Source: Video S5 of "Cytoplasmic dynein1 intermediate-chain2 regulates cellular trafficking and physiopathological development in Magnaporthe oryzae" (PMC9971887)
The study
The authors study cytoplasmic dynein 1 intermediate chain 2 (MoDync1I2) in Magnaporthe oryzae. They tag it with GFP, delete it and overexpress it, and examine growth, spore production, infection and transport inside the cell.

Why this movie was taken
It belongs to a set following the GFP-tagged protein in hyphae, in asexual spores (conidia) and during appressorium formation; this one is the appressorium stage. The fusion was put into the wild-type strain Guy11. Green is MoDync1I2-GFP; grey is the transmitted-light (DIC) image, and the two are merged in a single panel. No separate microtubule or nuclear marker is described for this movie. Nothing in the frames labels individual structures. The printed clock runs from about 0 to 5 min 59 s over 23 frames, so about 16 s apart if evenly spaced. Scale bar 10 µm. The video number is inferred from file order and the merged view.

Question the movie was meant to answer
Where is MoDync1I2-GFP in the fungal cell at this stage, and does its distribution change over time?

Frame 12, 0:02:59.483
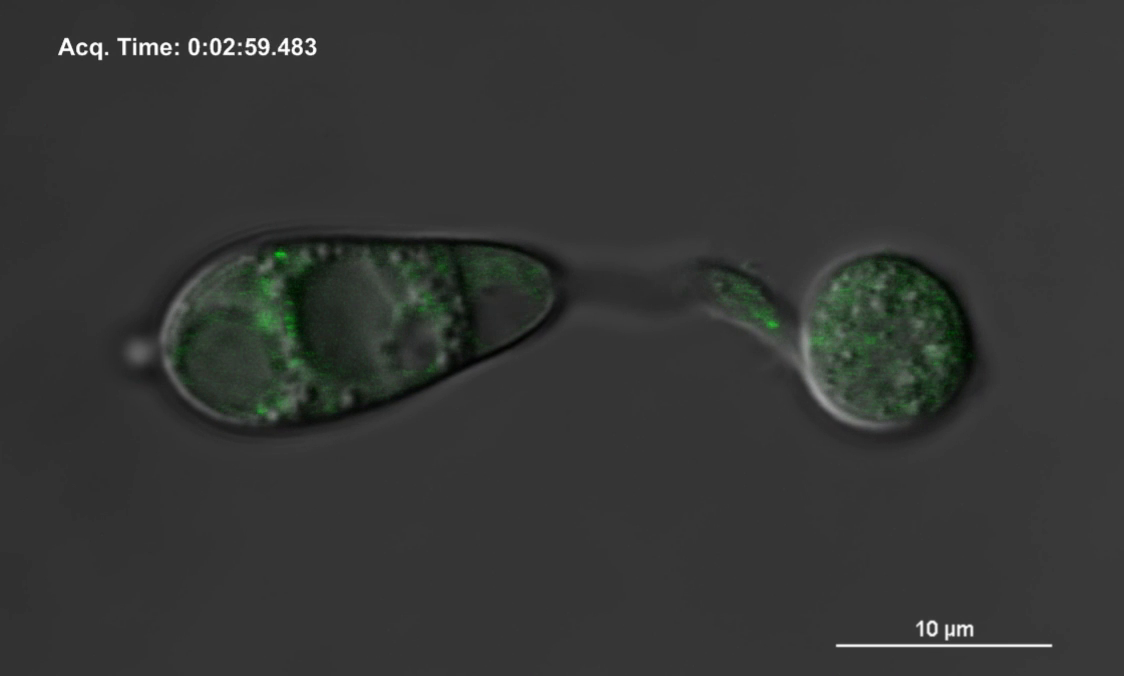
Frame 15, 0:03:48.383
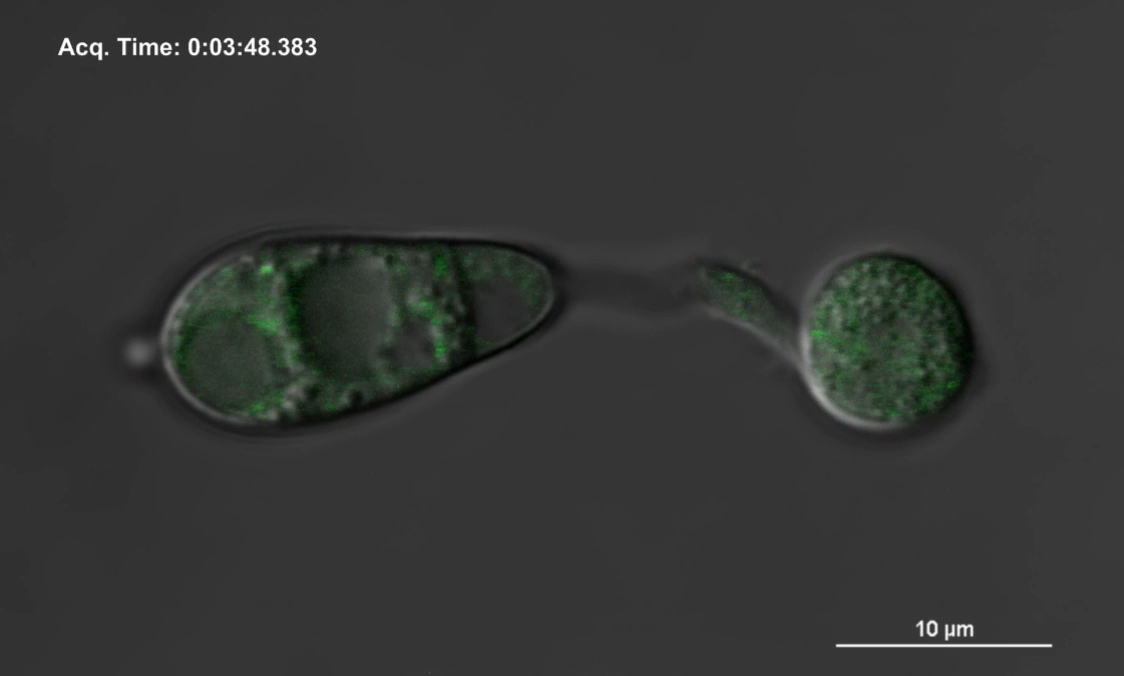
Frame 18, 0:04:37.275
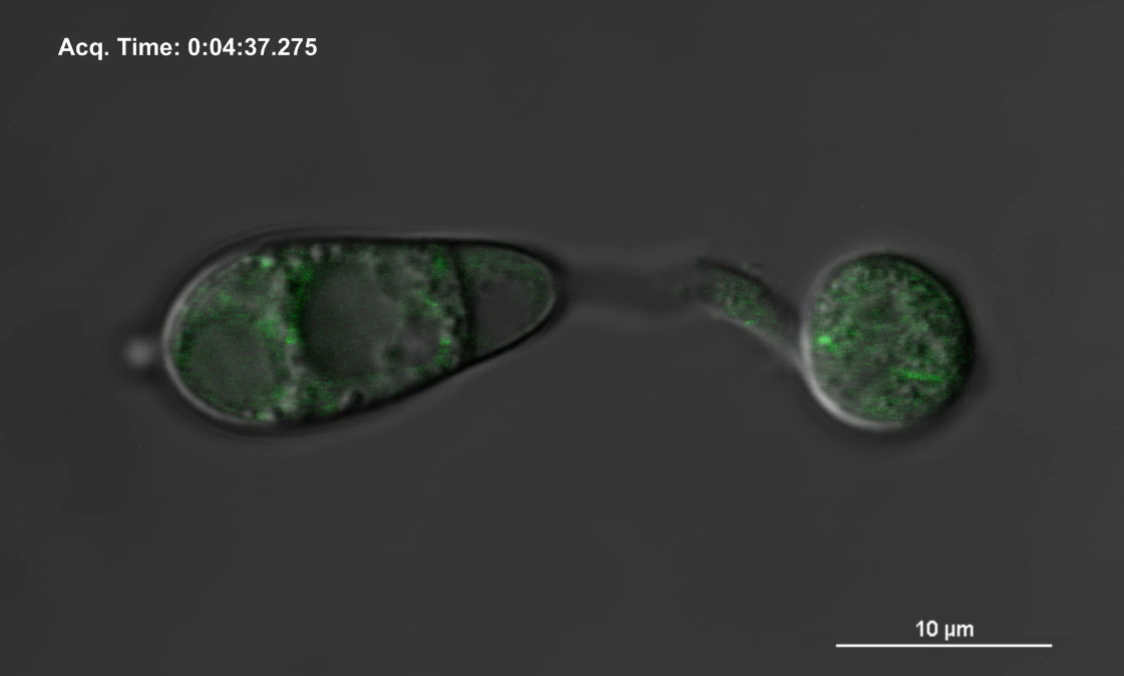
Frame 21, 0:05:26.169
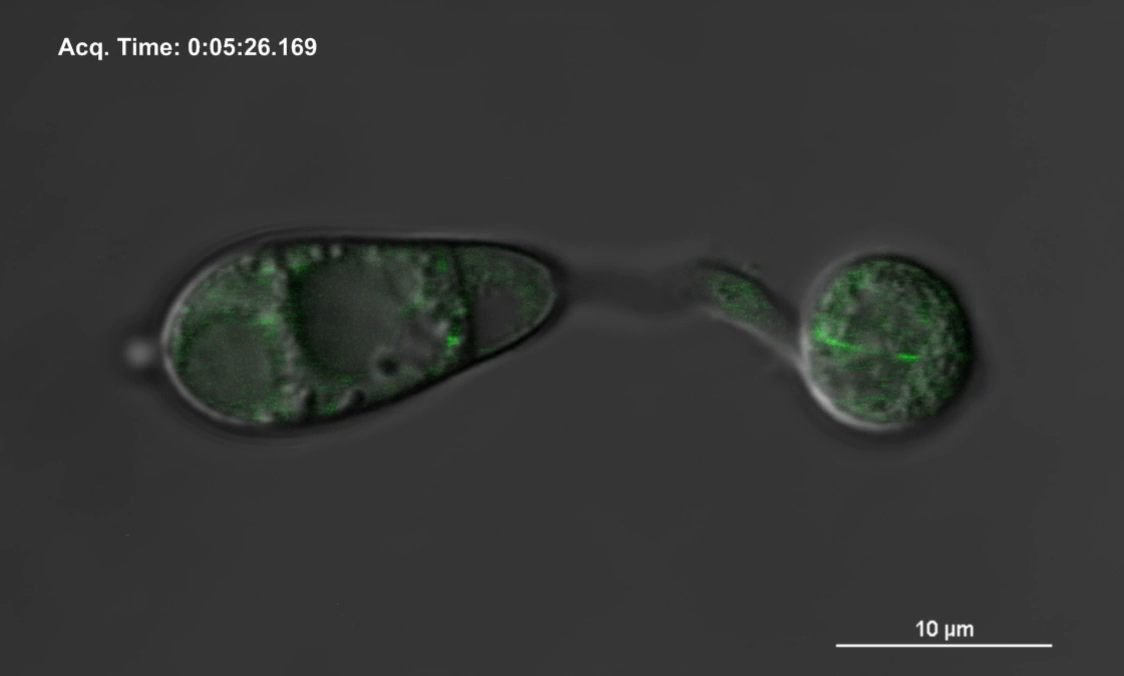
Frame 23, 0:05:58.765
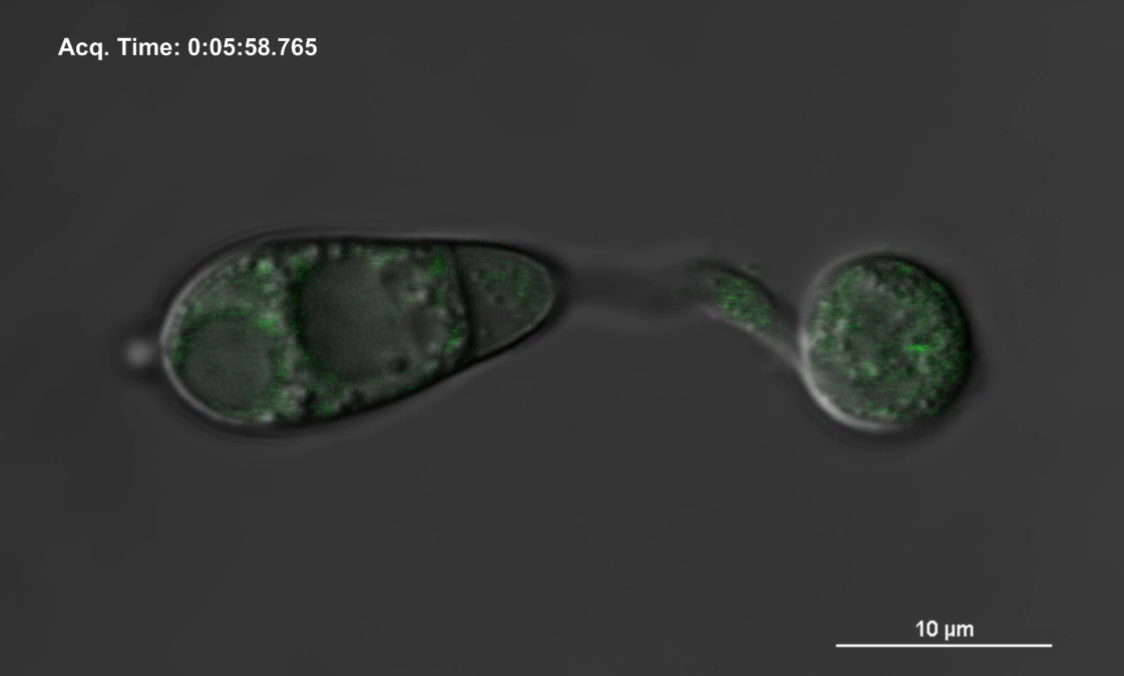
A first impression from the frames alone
A compact MoDync1I2 focus becomes a line that persists and drifts sideways as one object through stirring cytoplasm. Seen: a focus at about 4:05 elongates by 4:21-4:37 into a thin streak up to about 2 µm. The streak stays visible in every later frame, dims and brightens, lengthens again at 5:42 and shortens at 5:59, while moving about 1.5 µm toward the cell interior. The granules around it rearrange in each interval, and earlier foci usually lasted well under 1 min. Known: in other filamentous fungi dynein is mostly reported as comets at microtubule plus ends or as moving cargo, so a stationary decorated segment lasting nearly 2 min is less usual. Inference: dynein may coat a stable microtubule segment or bundle, or a tubular organelle, that is being swept sideways. The length changes could be loading and unloading, or tilting through the focal plane.

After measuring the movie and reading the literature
A dynein-tagged streak lingers inside one infection cell
In one infection cell of the rice blast fungus, a short green rod of a tagged motor-protein subunit is seen for about two minutes while it shifts about 1.4 µm and changes length; it may mark part of a microtubule, but no microtubule label was filmed to test this.

The decisive tests are missing: the set has no microtubule marker, z-stack, fast imaging, second appressorium movie or untagged strain. What follows concerns one streak in one cell.

The appressorium is the rounded cell this fungus uses to enter its host. A GFP-tagged dynein intermediate chain shows there as foci on a mottled cytoplasm. From 4:05 to 5:59 an object sits in the interior, away from the neck. It is found in 8 of 8 frames, 7-18 robust SD above background, and shifts 1.44 µm overall while the cell stays still to about 0.04 µm and the granules rearrange. So the signal is real. The GFP-only movie shows the same recording and is not a replicate.

The first description needs narrowing. The object is a line of 1.5 µm or more in only two of eight frames; otherwise it is a spot or a short rod. Its last step runs along its own axis, so a purely sideways drift is not shown, and sampling every 16 s cannot prove it is one object. Nor is long life special: 4 of 14 tracks in this cell last five frames or more, the neck focus for 17. What distinguishes the streak is its elongation.

In frames 21-22 the neck focus sends a trail towards the streak. The trail beats all parallel and rotated control paths. In the other five frames with a neck focus it is weak or absent, with ranks as low as 17 of 17, and the test was made after the trail had been seen.

I favour a microtubule segment or small bundle bending or tilting through the optical section, at about even odds. The conidium movie shows thin lines at septal foci by eye, Figure 2C shows rods and lines in another conidium and germ tube, and appressoria of this species contain curved, bundled, dynamic microtubules (PMC10932144). Successive motors on one track, or a stalled tubular cargo, remain possible. One growing end is unlikely, since hyphal microtubules grow about 0.44 µm/s, some 7 µm between frames. Scan smear is unlikely, although the longest streaks do lie near the scan axis.

The paper already places the protein on microtubules and at their plus ends at all stages, without describing this streak in the passages read. Dynein on microtubules and at fungal septa is known (PMC2772020; PMC11042379). What is left as new is a 114 s record of one rod in one appressorium. That is a new case of a known kind and of low interest until it is repeated with tagged tubulin.

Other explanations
(a) Different dynein comets or cargoes on one track in successive frames, about 25%. For: 16 s interval, 0.88 µm jump, two-fold brightness and length changes. Against: mostly small steps; only two faint interior objects in frames 1-15. It also implies a track, so only the 'one object' part differs. A single growing-end comet is unlikely: hyphal microtubules grow about 0.44 µm/s (PMC10932144), about 7 µm per interval.
(b) One stalled cargo or tubular organelle, about 17%. For: compact spot in frame 16; other long-lived spots in the same cell. Against: length doubles and halves within single intervals. Untested, no organelle marker.
(c) Short mitotic spindle, about 4%. For: spot turns into a 1-2 µm bar. Against: length goes up and down. Untested, no nuclear marker.
(d) Scan artefact, noise or autofluorescence, about 4%. For: green texture is elongated along the scan axis and the two longest streaks lie 4-8 degrees from it; no untagged movie. Against: the brightest focus is elongated at 85 degrees; 8 of 8 frames at 7-18 SD.

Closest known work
Nearest: PMC10932144 (opened, passages): M. oryzae appressorium microtubules, net-like, curved, dynamic and bundled, filmed in a middle slice. Same cell type; tubulin and MoMal3 label, no dynein. Left as new: only that a dynein-subunit rod was followed there for 114 s in one cell.
PMC11042379 (opened, passages): Aspergillus GFP-dynein forms plus-end comets and accumulates at septa, where MTOCs lie, when dynein is activated. Hyphae; no drifting rod.
PMC2772020 (opened, passages): HeLa GFP-intermediate chain; spots and comets along microtubules, radial array labelled in late interphase and prophase. Mammalian.
PMC5834530 (search listing only, not opened): M. oryzae dynein light chain that binds the same intermediate chain.

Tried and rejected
Cell drift, saturation and repeated frames: not the cause. Brightness smear along the scan line: not supported, since the brightest focus is elongated at 85 degrees. A neck link in every frame: rejected. Unusual persistence as evidence: rejected, 4 of 14 tracks last 5 frames or more. Conidium ridge tracker: hit the edge of its window, discarded. Same-field conidium tracks in a check include the printed clock (y about 50) and are not used; hyphal tracks are crowded, and one starts near the scale bar (162,437) or outside the main hypha, so no rate is quoted from them. Literature searches listed no paper with a drifting dynein line in an appressorium; they cover openly licensed papers only.

